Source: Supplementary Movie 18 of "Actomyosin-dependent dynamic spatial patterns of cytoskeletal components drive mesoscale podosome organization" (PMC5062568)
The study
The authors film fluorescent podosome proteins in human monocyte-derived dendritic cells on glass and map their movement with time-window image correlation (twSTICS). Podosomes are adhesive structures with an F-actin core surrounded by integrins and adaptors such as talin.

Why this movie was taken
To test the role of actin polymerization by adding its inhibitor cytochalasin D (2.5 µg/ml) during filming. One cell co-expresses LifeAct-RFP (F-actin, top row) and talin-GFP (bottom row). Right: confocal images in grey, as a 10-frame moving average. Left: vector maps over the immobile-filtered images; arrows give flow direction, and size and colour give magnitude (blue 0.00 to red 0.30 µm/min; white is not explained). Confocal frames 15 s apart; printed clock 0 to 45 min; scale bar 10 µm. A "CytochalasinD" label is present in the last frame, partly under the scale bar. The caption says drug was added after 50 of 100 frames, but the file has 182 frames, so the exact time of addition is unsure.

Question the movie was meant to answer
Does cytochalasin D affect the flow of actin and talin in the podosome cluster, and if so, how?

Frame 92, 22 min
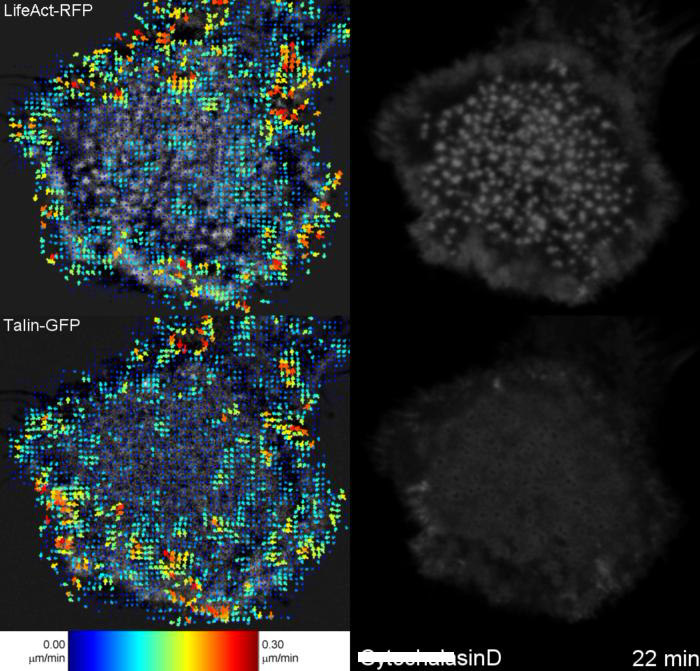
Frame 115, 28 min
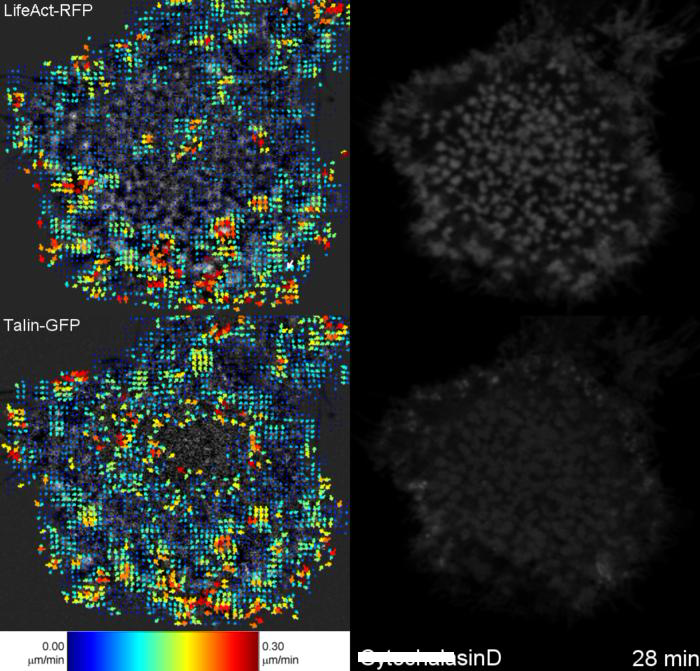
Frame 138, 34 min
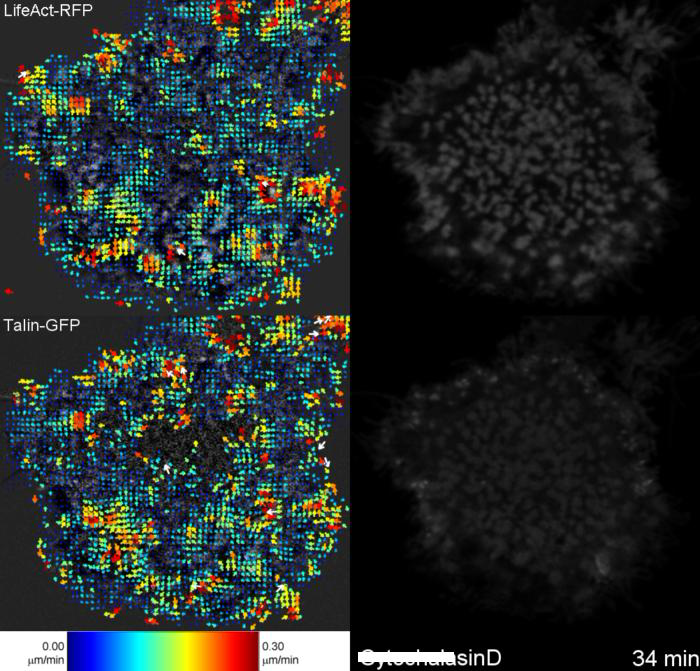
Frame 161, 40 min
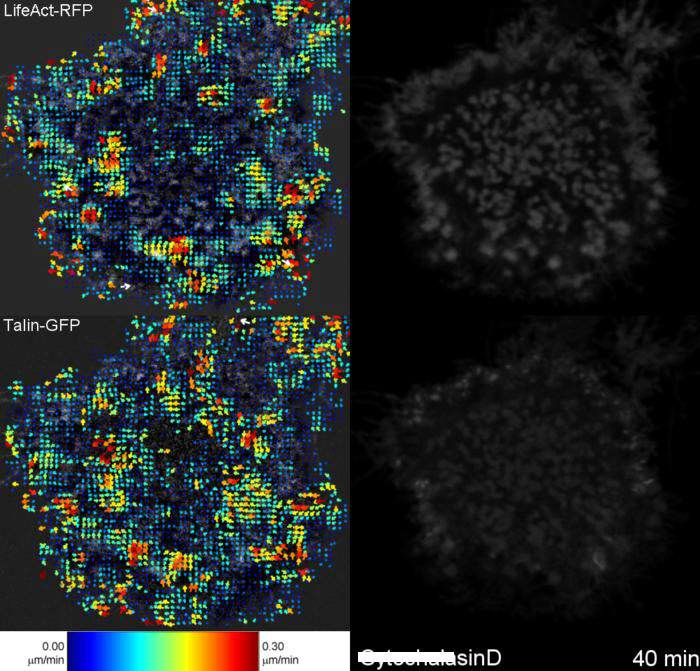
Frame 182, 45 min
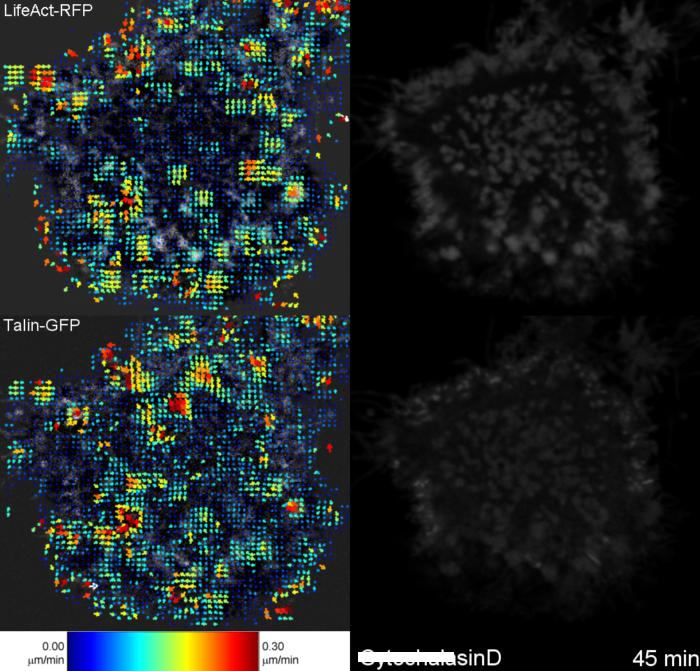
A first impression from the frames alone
Talin inverts from a meshwork with a hole at each core to blobs lying on the cores. Seen: before the drug label, talin forms a near-continuous meshwork with dark holes at the cores. In the first drug frames the holes are already shallow. By about 28 min (frame 115) talin is separate blobs matching the actin cores, and it later elongates and joins as they do. Talin fades by about a third between podosomes but hardly on the cores, so uniform bleaching does not explain it. Established: talin normally sits in the ring and links integrins to actin. Inference: ring integrity may need ongoing core growth or tension from radial cables. Without these, rings may collapse inward, or outer talin may leave and reveal a core-bound pool. This is a change of architecture, not just of flow.

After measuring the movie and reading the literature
Talin's holes at podosome cores vanish after cytochalasin
In the one filmed dendritic cell given a drug that blocks actin growth, the adhesion protein talin faded from the spaces between the cell's actin feet but not at the feet, so a sheet with dark holes came to look like bright blobs on the feet.

This rests on one cell, and the tests that would settle the cause (a singly labelled talin cell, a soluble marker, an endogenous stain) cannot be made from these files.

What is seen is clear. Before the drug, talin fills the podosome cluster and leaves a dark hole at nearly every actin core. After the cytochalasin D label the pattern reverses: cores brighter in talin than their ring go from 1-2% to 19% in the first labelled frame, 78% at frame 100 and 99% at frame 115, and the local correlation with LifeAct goes from about -0.06 to 0.87. Of 34 cores followed, 1 was inverted at frame 91 and all 34 from frame 110, though only 34 of 138 survived tracking and matching across the join is uncertain. The film joins two series with an unknown gap. Untreated talin movies keep holes or rings in 3 of 3, but only Movie 15 was measured core by core.

The change is mainly a loss between cores. Talin in actin-poor gaps falls by about half together with the actin there, while core talin stays level and talin outside the cluster hardly changes. The first reader's idea that outer talin leaves and reveals a core pool therefore fits better than inward collapse. Deblurring, with an assumed point-spread, does give some core gain, so inward movement is not excluded.

Several results limit the claim. The pre-drug holes allow a LifeAct leak of up to 0.28 of the actin signal. Subtracting that much removes the positive core signal until about frame 115-138 and leaves only a small one late; correlation at 0.25 is 0.13 at frame 115, 0.44 at 138 and 0.58 at 182. The holes vanish under any allowed leak, but how strongly talin marks the cores depends on it. Actin-talin correlation also rises outside the cluster, as leak or thickness might give. Heavy blur can make 57% of cores bright, although the real images sharpen. Binding partner, tension and growth are untested.

The source paper analyses only flow. In Figure 7, the text passages and the searched supplements I found no mention of talin changing place; the Figure 7c inset shows only the early, near-uniform stage. The nearest paper opened, PMC6113363, reports that zyxin stays with a less distinct ring after the same dose while vinculin goes. New here would be talin, its live time course and its loss between cores. A 2013 paper with related stainings could not be opened, so this is a provisional new case of a known kind.

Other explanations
Probabilities as the main cause, summing to 1 with the above.
1) Talin truly leaves the gaps, but the core blobs are LifeAct-RFP leak (0.12). For: at c = 0.25 correlation is -0.37 at frame 100 and only 0.13 at 115; at 0.30 it is -0.15 at 115. Against: at 0.25 it is still 0.44 at 138 and 0.58 at 182, at 0.30 0.22 and 0.45; the talin-on-actin slope rises 0.05 to 0.42 as actin dims; core talin stays flat while core actin falls 89 to 55. Methods state sequential capture for GFP-RFP on the SP8, but which microscope took this film is not known.
2) Focus shift (0.08). For: a focal change at the join is possible; blurring frame 91 at sigma 4 px makes 57% of cores brighter than their surround, correlation 0.35. Against: the images sharpen instead (LifeAct 0.076 to 0.111, talin 0.073 to 0.115).
3) Cell thickness or soluble talin at cores after the membrane between them changes (0.15). Untested; no volume marker. For: channel correlation also rises outside the cluster. Against: dense cores excluded talin before the drug.
4) Ring collapse inward (0.15). For: deblurred core gain, zyxin's inward change with the same drug. Against: raw core talin does not rise while the surround loses half.
Bleaching as the cause: rejected, since talin outside the cluster is nearly constant.

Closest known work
Nearest: PMC6113363 (passages opened), same group, dendritic cells, 2.5 ug/ml CytoD for 10 min, fixed ventral membranes. Vinculin and filaments vanish; zyxin stays, its ring is less pronounced and its distance to the remaining network decreases. Same: a ring protein stays near the core and loses ring shape under CytoD. Left as new: talin instead of zyxin, live time course, loss of talin between cores, and apparent reversal to a core-centred signal.
PMC6858452 (opened): talin's position is said not to be directed by ventral filaments, unchanged by stiffness; no talin with CytoD in the passages found.
PMC10202956 (opened): CytoD on LifeAct oscillation and flow only.
PMC4179490 (opened): beta2 integrin and talin in dendritic podosomes; no CytoD passage found.
PMC6800454 (opened): ring tension; searched terms gave one passage, no cytochalasin.
PMC5062568: source, opened.
Not reachable: van den Dries et al. 2013 Nat Commun, which the authors say contains CytoD stainings. It may show talin, so novelty is provisional.

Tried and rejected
Rejected: bleaching and chance overlap, leak as the sole cause of the late pattern, mild blur up to sigma 3 px (33% bright cores, correlation 0.26). Not rejected: leak at frames 92-115, stronger defocus, thickness. Weak or failed: talin skew in the main movie was only -0.1 to -0.2 before drug, against about -1 in Movie 14; pre-drug panel registration is unreliable because the patterns oppose; tracking kept only 34 of 138 cores; library deconvolution failed and was redone by hand; LatA movie has no talin.

